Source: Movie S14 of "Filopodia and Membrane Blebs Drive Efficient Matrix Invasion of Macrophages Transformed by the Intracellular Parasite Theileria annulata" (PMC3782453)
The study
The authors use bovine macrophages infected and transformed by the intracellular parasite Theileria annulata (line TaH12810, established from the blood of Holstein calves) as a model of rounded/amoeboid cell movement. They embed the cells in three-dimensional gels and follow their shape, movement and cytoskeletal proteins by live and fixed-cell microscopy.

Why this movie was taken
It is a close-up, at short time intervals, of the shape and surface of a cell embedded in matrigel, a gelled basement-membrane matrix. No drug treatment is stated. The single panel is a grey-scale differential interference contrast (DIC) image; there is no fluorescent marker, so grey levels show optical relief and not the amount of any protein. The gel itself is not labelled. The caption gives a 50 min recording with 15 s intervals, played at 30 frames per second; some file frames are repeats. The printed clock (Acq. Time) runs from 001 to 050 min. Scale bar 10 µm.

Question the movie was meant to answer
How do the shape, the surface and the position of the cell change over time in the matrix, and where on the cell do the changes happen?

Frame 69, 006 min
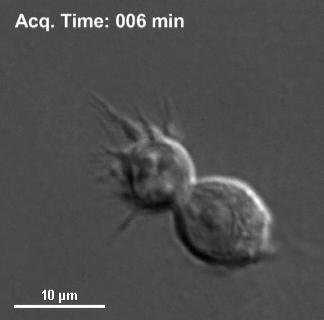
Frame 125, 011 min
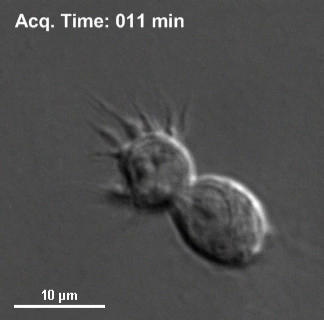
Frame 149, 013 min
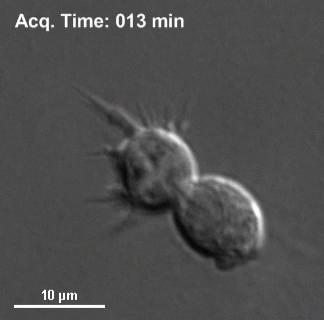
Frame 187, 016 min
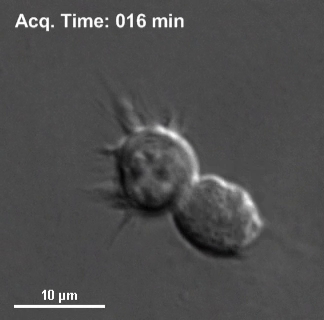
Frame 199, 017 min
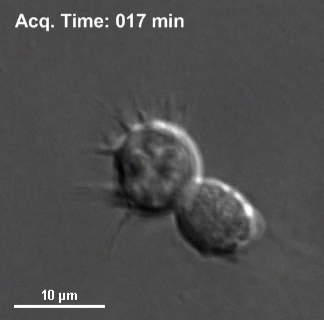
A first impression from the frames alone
Thin spikes repeatedly become cytoplasm-filled spindles or clubs and drain back, often keeping a thread-like tip. Seen: thin projections swell into spindles or clubs (frames 51, 235, 323, 340, 578) and then narrow or collapse, usually within a minute or so. The thread tip often outlasts the filling, and at 37-40 min the same projection fills, drains and refills while keeping most of its length. Known: filopodia are actin-supported and blebs are driven by pressure, and they are usually treated as separate protrusion types. Inference: here one may turn into the other, with an actin core acting as a guide and the membrane sleeve as an inflatable compartment. Local actin growth at the spike base is an alternative.

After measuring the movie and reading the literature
Cell spikes swell into blebs, then drain
Thin spikes at the front of one parasite-transformed macrophage swell into finger-like bulges and shrink back, usually within one to three minutes, which is the main result the authors themselves drew from this movie.

What cannot be tested comes first: this movie has no actin, membrane or cytosol label and no drug, so it shows shape only. Pressure, inflow and an actin core acting as a guide are inferences.

The shape change is real. In this one cell I followed nine clear events at high zoom. In eight of nine a thin spike is visible before the swelling. In six of nine the base swells first; in two a mid or distal swelling appears first at 15 s sampling, and one is unresolved. After emptying, a thread remains in four of nine, is lost in three, and cannot be judged in two. So the first reader's 'often' is fair but not general. At 5 min the contrast area along the spike goes from 3.0 to 5.7 to 2.6 um2, and at 29 min from 5.5 to 16.2 to 5.8 um2, with the distal half vanishing on collapse. A strip on empty gel over frames 300-378 reads zero. Each event spans several distinct acquisitions.

The drain-and-refill at 37-40 min is confounded by a neighbouring bulge and a second thread. A better case is the upper-left spike: a basal bulb at 296-306, thin at 309, then filling to the 29 min maximum with the shaft visible throughout. That is one reasonably clean case.

The best explanation is pressure-driven blebs expanding along existing spikes. Evidence against a simple bleb is that the paper found expansion and retraction comparable, the bulges are lined by F-actin, and protrusions form with Rho-kinase inhibitor. The slow cone before the 49 min club also suits local actin growth. These two may be mixed.

Repetition was not demonstrated: none of five other movies gave a spike traced through a full cycle, though S6 and S5 are suggestive.

The finding is the source paper's headline and comes from this movie. Figure 5B is the 29 min event itself, matching frames 320-356; 5C plots its area and 5F draws blebs on actin-cored spikes. The text says blebs expand from the base along existing filopodia-like protrusions and decay along them. Figures 2, S1 and S2 add no spike filling. A bleb review proposes that filopodia could favour blebs, whereas in zebrafish germ cells filopodia appear not to be essential for blebs. What is left as new is small: the counts of surviving threads and one refilled spike in one cell.

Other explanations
1) Local actin growth widens the spike base (small pseudopod): about 20%. For: F-actin-lined bulges; comparable expansion and retraction; protrusions persist in H-1152; slow cone over frames 540-573 before the 49 min club. Against: smooth rounded clubs and emptying in 20-60 s. A mixture is possible. Decisive test, actin plus cytosol dye, not possible here.
2) Separate blebs overlapping spikes in depth: under 5% for the 5 and 29 min events, where bulge and shaft are continuous; about 40% for the 37-40 min refilling; more plausible for the flank club, which is rounded and off axis. No z-stack, so not excluded directly.
3) Focus, drift or repeated frames: under 2%. Events span several distinct acquisitions and neighbouring spikes stay sharp.

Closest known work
PMC3782453 (source, opened) is nearest: same cell, same events, same proposed mechanism. Left as new: only event counts, tip survival in 4 of 9, and one reasonably clean refilling.
PMC9337749 (passages opened): says filopodia or microspikes could favour blebs through membrane curvature, citing Dictyostelium and zebrafish germ cells; bleb site choice, not filling of a spike.
PMC4397908 (passages opened): in zebrafish germ cells filopodia persist near blebs, but their distributions are independent and filopodia appear not essential for blebs; a contrast.
PMC6158345 (passages opened): treats filopodia and pressure blebs separately.
PMC6391022 (abstract only): cytoplasm flows into inflating blebs in germ cells.

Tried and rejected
Repeated frames, drift or focus as cause: rejected. 'Tip thread usually outlasts filling': narrowed to 4 of 9, with 3 of 9 against and 2 undetermined. 'Always base first': narrowed to 6 of 9. The 37-40 min refilling as sole proof: rejected as confounded. Using S12 Lifeact to find an actin core: not resolved in the sampled frames. Repeat in other movies: not demonstrated. Searches found only the source paper as a direct match; the index is limited.

